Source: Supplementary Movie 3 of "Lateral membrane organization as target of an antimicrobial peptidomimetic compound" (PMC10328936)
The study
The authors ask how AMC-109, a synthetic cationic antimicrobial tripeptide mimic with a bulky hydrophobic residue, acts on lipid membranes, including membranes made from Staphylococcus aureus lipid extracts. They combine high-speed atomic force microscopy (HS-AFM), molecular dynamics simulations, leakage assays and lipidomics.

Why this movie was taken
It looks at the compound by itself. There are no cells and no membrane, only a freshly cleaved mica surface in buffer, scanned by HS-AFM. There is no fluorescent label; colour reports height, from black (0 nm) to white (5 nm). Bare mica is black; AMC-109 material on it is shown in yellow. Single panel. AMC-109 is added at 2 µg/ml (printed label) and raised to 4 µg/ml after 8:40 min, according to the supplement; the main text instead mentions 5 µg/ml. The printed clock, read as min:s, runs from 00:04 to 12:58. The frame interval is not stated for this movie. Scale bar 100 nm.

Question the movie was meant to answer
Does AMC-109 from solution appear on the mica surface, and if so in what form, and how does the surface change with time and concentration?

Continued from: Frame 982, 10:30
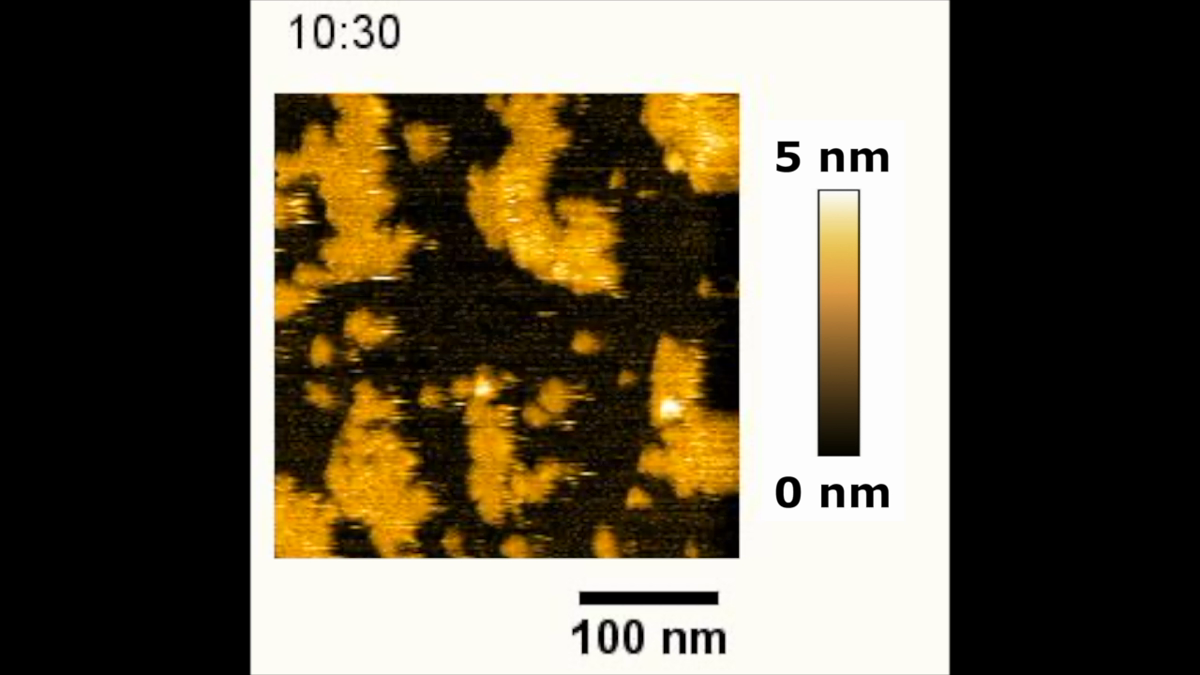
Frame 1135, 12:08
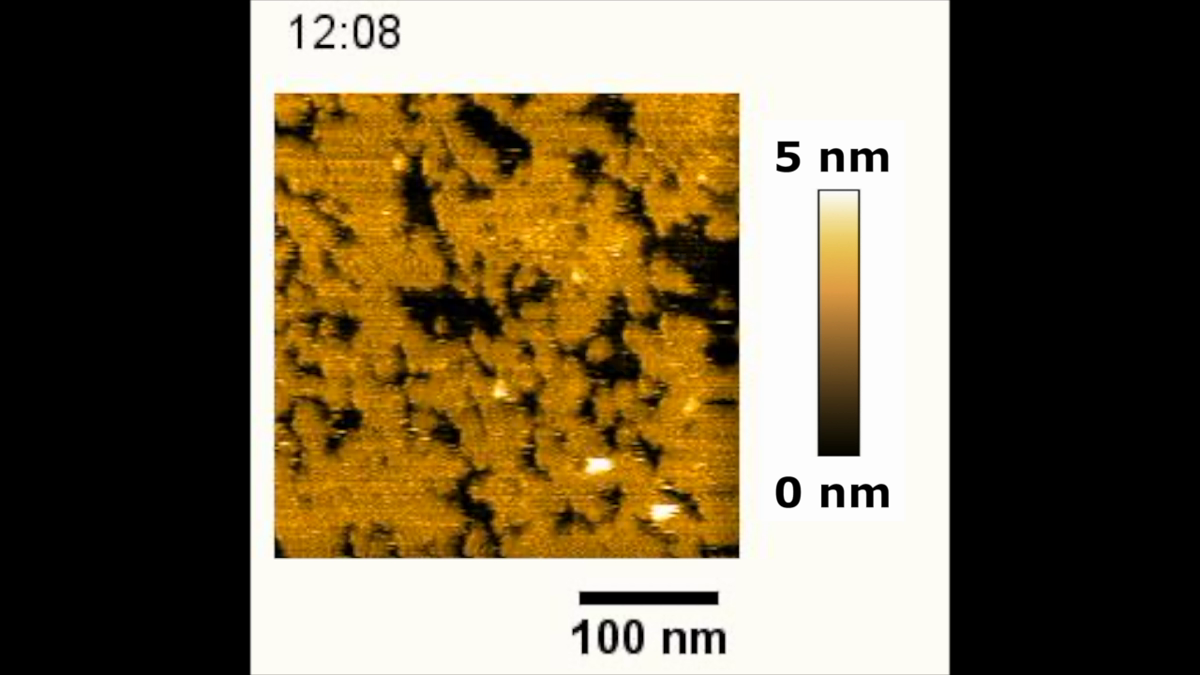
AMC-109 is closing into a nearly continuous layer at 4 µg/ml: coverage rises from a little over a third of the mica to roughly 85% in 98 s. Two processes now work together. Existing islands widen, filling the bay inside the curved upper-centre island by about 10:50, while many small new bodies settle on the bare mica between them, clearly so from 10:46. These broaden and join their neighbours until the mica survives only as patches and narrow seams by 11:52. Coverage rises fastest, at about 0.6% of the area per second, while bare mica is shrinking, so the remaining bare surface fills faster and faster. More edges to grow from and many new landings could both explain that. The last gaps close unevenly, and a bare patch left of centre shrinks from its right side.

The layer stays at about the height of the first particles, 2–3 nm, so AMC-109 evidently prefers mica or island edges over stacking; outward-facing charges may discourage a second layer. Two new spots at lower right, near or above 5 nm, are exceptions, perhaps larger assemblies landing on top. Persistent seams suggest joined pieces do not immediately fuse into a uniform sheet.

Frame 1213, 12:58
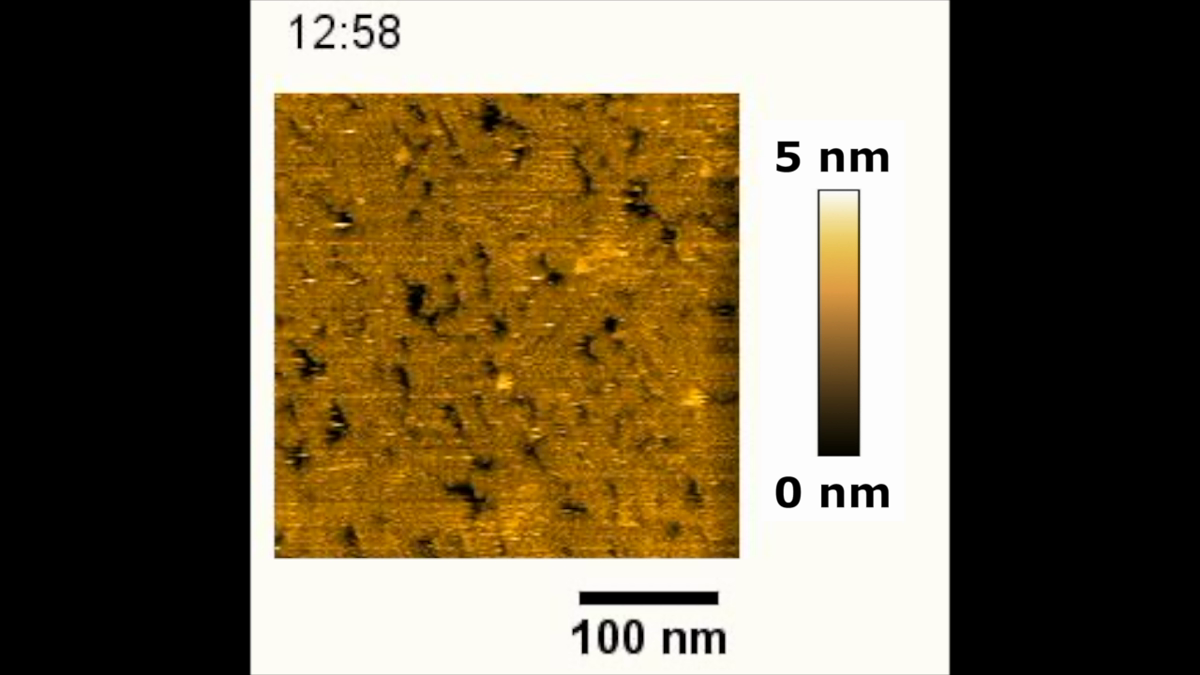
AMC-109 is completing a single layer at 4 µg/ml: coverage rises from about 85% to roughly 95% in 50 s, leaving scattered pits and short seams. Gaps close both from their edges and by sudden filling. The large bare patch near the right edge first shrinks inward, then fills between 12:40 and 12:42, with new material inside partly ringed by a seam. The pit to its upper left stays open until 12:36, then by 12:38 holds material ringed by a thin seam that later largely disappears. Both fit assemblies landing inside and joining their neighbours. Many seams have now filled, so the persistence noted at 12:08 was largely temporary, although the tip may not reach into the narrowest gaps.

A second layer still does not take hold. Both tall spots are gone by 12:10. From 12:12 to 12:44 most scans show a compact spot about 18–20 nm wide and at or above 5 nm, usually only one at a time and first at changing places. It settles at upper left from 12:26, though a similar spot lies about 40 nm away at 12:38, and it is gone by 12:46. A single assembly moving over the layer would explain this; repeated landing and loss, or tip pushing, remains possible. Either way, material holds far less firmly on the layer than on mica, and growth looks self-limiting once mica is covered. The slightly lower apparent height probably reflects baseline adjustment as bare mica disappears, rather than thinning.

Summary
AMC-109 carries positive charges and a bulky hydrophobic residue. Charge probably draws it to negatively charged mica, while the hydrophobic part could hold molecules together. At 2 µg/ml, the mica first received only brief contacts (00:04). Compact particles about 10–20 nm across and 2–3 nm tall then appeared, probably assemblies of several molecules. From 00:58 one stayed fixed, moving only with sample drift, and others followed, while some seemed to hop, exchange or leave. Occupied sites rose to seven by 04:34 and about 13 by 07:28–07:44, then changed little, covering only 2–3% of the mica.

After the increase at 8:40, existing assemblies survived and gained only a few neighbours by 08:52. Sideways growth was clear by 09:08. Islands widened and joined, covering a little over a third of the mica by 10:30, while many new bodies filled the spaces between them from 10:46. Coverage reached roughly 85% by 12:08 and 95% by 12:58, as a layer about 2–3 nm thick with scattered pits and no lasting second layer.

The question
Yes, AMC-109 material appears on mica: first as separate nanometre-scale particles (02:08, 04:34, 07:44), then as merging islands (10:30) and a nearly complete single layer (12:58). At 2 µg/ml, particles accumulate slowly toward near-balance; after the increase, the layer forms within about four minutes. The form and sequence are answered clearly. The role of concentration is answered only partly: exposure time rose too, addition disturbed the scan, no 2 µg/ml control continues beyond 8:40, and the final dose is reported inconsistently. The movie also cannot show whether assemblies formed in solution or on mica, or how molecules are arranged inside them.

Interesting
First, growth changes within half a minute from near-balance to rapid spreading: coverage gains about 0.01% of the area per second before the increase, then about 0.25% and later 0.6%. Bare mica also fills faster as more is covered. This could mean cooperative adsorption past a threshold, although slow mixing after addition could contribute. I am confident of the change in rate, but only moderately of a threshold. Graded doses on fresh mica, with constant-dose controls and light scattering of the solution, would test it.

Second, the layer stays near particle height, and tall spots on it do not last; from 12:12 to 12:44 they change place as if an assembly were moving over the layer. Outward-facing charges could repel further material. Self-limitation is fairly well supported over these minutes; its cause is a guess. Varying salt, following the full layer for longer and lowering the tip force would help.

Third, assemblies at 2 µg/ml differ in hold and in what an encounter leads to. Several neighbours met and parted, but the lower-left body roughly tripled its volume at 06:20 and kept most of that gain, and its extra height, to 08:52, while the lower-right pair became one body after 04:30. Uneven contacts or assembly sizes could explain this. Confidence is high for uneven hold and for the lasting gain, and low for how the material joined, since packing and tip effects could look similar. Faster scans at varied force, plus single-particle tracking of labelled compound, could test it.

